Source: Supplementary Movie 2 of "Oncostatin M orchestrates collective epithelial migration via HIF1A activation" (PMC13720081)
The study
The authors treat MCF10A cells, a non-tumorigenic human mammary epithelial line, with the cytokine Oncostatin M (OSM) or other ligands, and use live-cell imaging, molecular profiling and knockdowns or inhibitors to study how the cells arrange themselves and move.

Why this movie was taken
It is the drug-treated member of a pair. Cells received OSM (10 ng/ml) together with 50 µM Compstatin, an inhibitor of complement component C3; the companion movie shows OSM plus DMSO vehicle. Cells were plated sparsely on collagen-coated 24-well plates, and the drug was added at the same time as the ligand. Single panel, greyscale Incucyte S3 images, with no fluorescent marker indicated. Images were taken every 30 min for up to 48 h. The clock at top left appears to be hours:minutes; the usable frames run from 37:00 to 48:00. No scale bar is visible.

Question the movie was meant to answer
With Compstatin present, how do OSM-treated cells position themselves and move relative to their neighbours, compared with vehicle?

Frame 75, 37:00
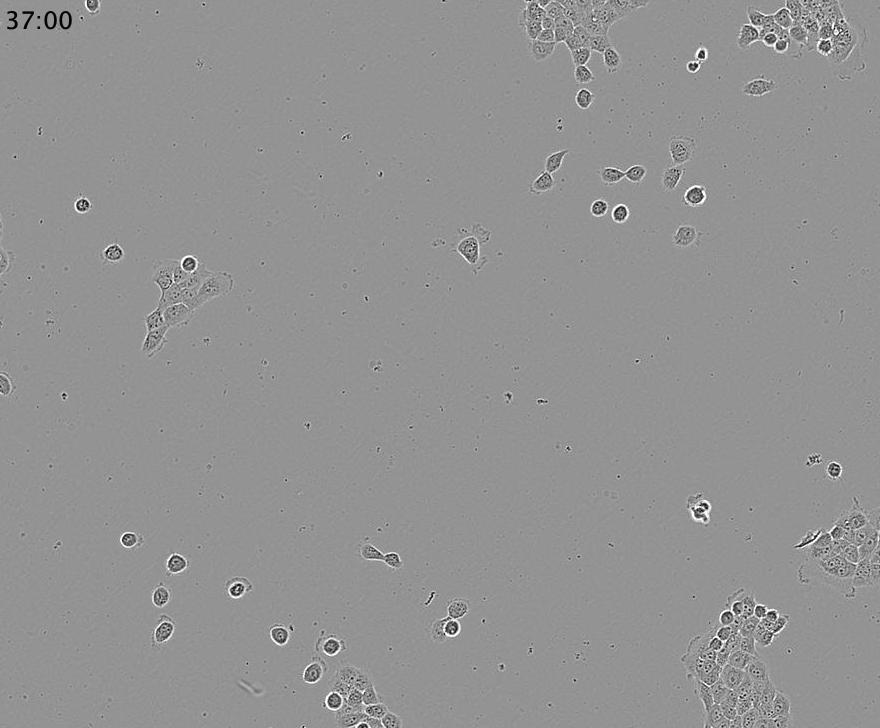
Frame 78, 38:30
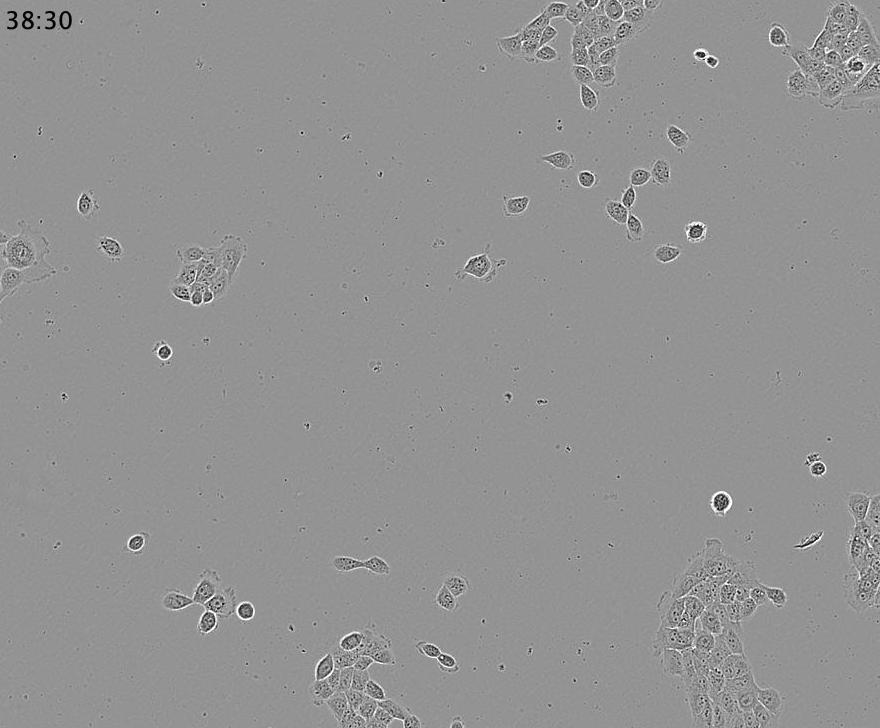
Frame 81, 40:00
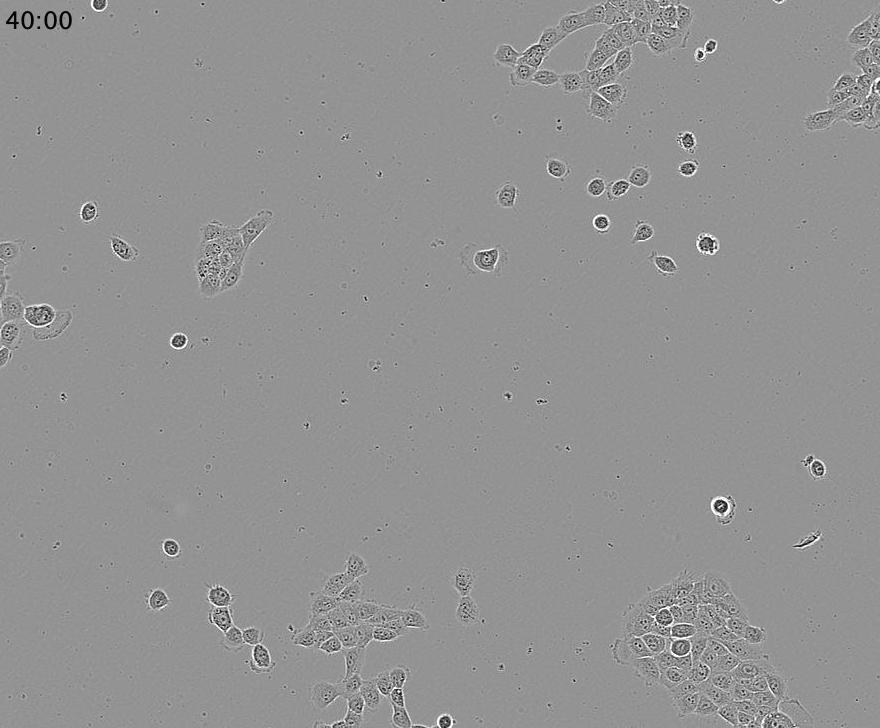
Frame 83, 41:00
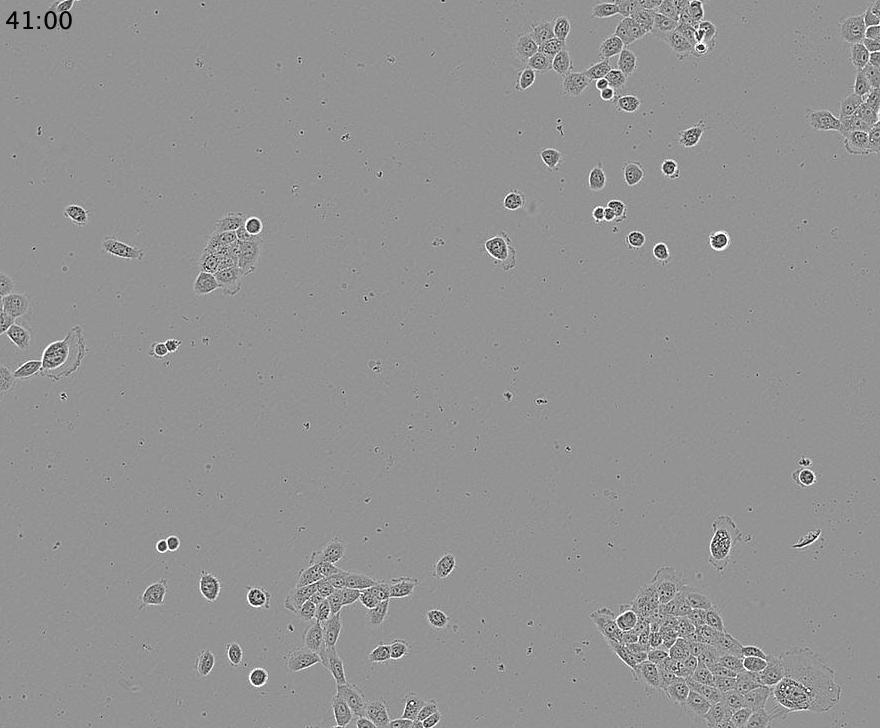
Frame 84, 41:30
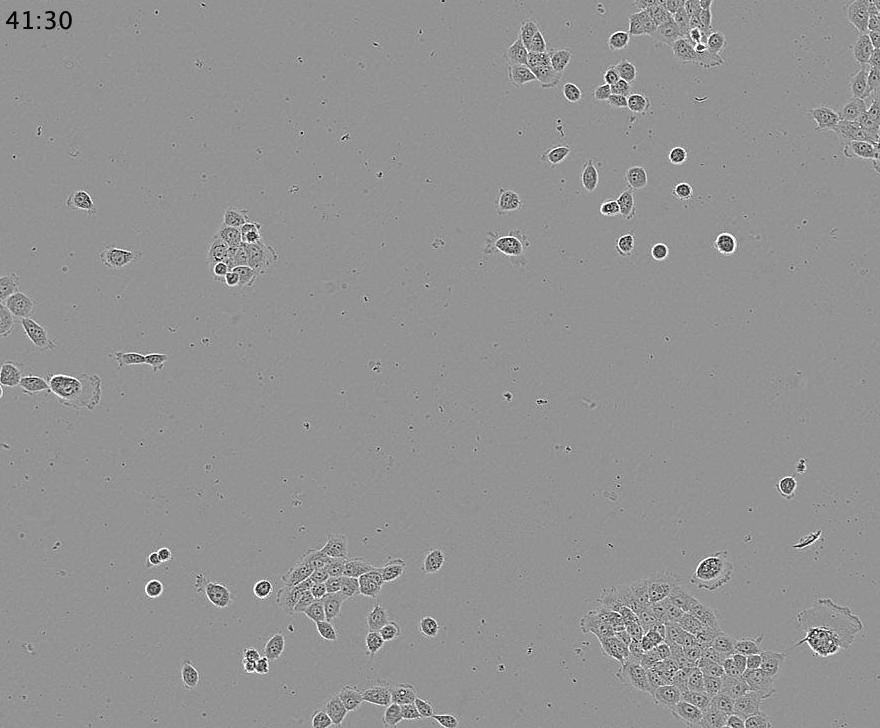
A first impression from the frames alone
A cloud of barely touching cells stays together without becoming an island or dispersing. Seen: for 11 h the loose group's cells change partners almost every frame, yet the group keeps roughly the same territory. Its lower boundary hardly advances, and the large bare area below stays empty in every close-up. The group becomes more crowded as cells divide. Inference: if blocking C3 only removed attraction, motile singles should leak into free space. Confinement without lasting contact suggests residual long-range attraction, a local deposited matrix, or motility with very low persistence. The notes cover contact turnover but not this steady outer boundary.

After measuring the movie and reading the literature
Loose cell cloud just spreads by random walking
In one movie, a loose group of drug-treated breast epithelial cells seems to hold its territory for 11 hours, but its lower edge spreads about as far as simulated cells that ignore each other, so no hidden attraction is needed to explain it.

With complement C3 inhibited, about a dozen MCF10A cells sit scattered beneath two upper islands from 37 to 48 h. The first reader saw them hold their ground without lasting contacts and asked what confines them. First, what cannot be tested here: this is one group in one field, the vehicle movie has no loose cloud to compare, and no washout, receptor block or matrix label exists. I can ask only whether confinement needs explaining.

The group, its brief contacts and the bare collagen below it are real, and drift is negligible. For the first four to five hours the lower edge barely moves (y=246 to 251), but it then advances to 298, two to three cell diameters in all. Crowding is not only division: the upper left island breaks up from about frame 83 and its cells join from above. Earlier frames suggest that the core arose from a few founders dividing in place.

The decisive test is the one the reader proposed. Dividing walkers that ignore one another were started from the 11 cell positions at frame 75. In 5 of 5 settings, including steps taken from cells outside the group and three division rates, the real lower edge falls within the simulated range at all six times (percentiles 0.27-0.76), and an empty zone below y=300 occurs in 59-78% of runs. The finding's own refutation criterion is met.

Cells step 12.4 px per half hour with almost no memory of direction (correlation 0.06), and swaps do not explain the small steps. No inward bias is detected over 29 tracks (radial step -1.35 to 1.19 px), nor movement toward non-touching neighbours.

Some measurements limit this. Resampled by track, a pull of 5% per frame is excluded, but one near 2% only narrowly, and only horizontally. The near-linear mean squared displacement has a wide exponent (0.75-1.23) and discriminates poorly, since synthetic pulled walkers look similar. Horizontal spread at the last frame is low (percentile about 0.1), though not at the other five times.

So of the reader's three options, low persistence is sufficient; residual attraction and deposited matrix are unnecessary and untested as causes. In what I read, the paper reports reduced clustering and coordination with Compstatin and mentions co-attraction, but no boundary measure. Its Fig 4 could not be opened; the viewed supplementary figures 1, 3 and 5 do not show this experiment. Epithelial random walks with transient contacts are established, and C3a co-attraction is known in neural crest. I rate this as ordinary diffusion read as cohesion.

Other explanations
(a) Weak residual long-range attraction, about 9%. For: the paper lists co-attraction as a possible mechanism; a pull near 2% per frame is not firmly excluded; frame-97 horizontal spread is low. Against: no net step toward non-touching neighbours (-0.65 +/- 0.99 px at 32-45 px; 0.95 +/- 1.18 px at 45-80 px), and close ones tend to separate (about -2.1 +/- 1.1 px). A 2% pull would hold the median edge near 252 without divisions; observed 298.

(b) Deposited matrix or an uncrossed edge, about 7%. For: nothing direct; matrix cannot be seen here. Against: cells at y 240-300 show no upward bias (0.16 +/- 0.99 px, n=70) and the edge advances onto bare collagen.

(c) Tracking or processing artefact hiding a real bias, about 6%. Against: negligible drift, same step in well-separated cells. For: short tracks, and left-edge singles flatten at long lag with few tracks.

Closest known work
Nearest: PMC3422298 (passages opened): migrating MDCK epithelial cells with finite contact lifetimes (about 200-600 min), motion fitted as an unbiased persistent random walk (P about 29 min). Same: transient contacts plus random-walk transport. Differs: line, laminin, contact lifetimes not measured here. 

PMC2835765 (passages opened): MCF-10A lines follow a bimodal correlated walk; a random-walk fit gives about 10 min persistence, although their 2 h MSD is super-diffusive. Same: little memory expected at 30 min sampling. Differs: plastic, no OSM. 

PMC3272547 (passages opened): C3a/C3aR co-attraction in neural crest; blocking it disperses cells. Differs: directional bias was measured there, none detected here. 

PMC12496203 (listing only): OSM combinations in MCF10A; not opened. 

Left as new: nothing established.

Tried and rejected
Looked for an MSD plateau, inward step bias, movement toward non-touching neighbours, and a lower edge more confined than walkers; none found. My earlier claim that a 2% pull was clearly excluded used steps as the unit; resampling by track widened the intervals and the claim is narrowed. MSD linearity was demoted because synthetic pulled walkers have similar 10 h MSD. Net/summed-displacement ratio: group mean 0.98 but median 0.44 (10 tracks), vehicle clones 0.83 and 0.71 (16 tracks); the lower group median goes against my reading, too few tracks to use. Compstatin singles have larger MSD than vehicle singles (675 vs 396 px2 at 2 h); one field each and different time windows, so not claimed as a drug effect. A first segmentation that lumped touching pairs was replaced.

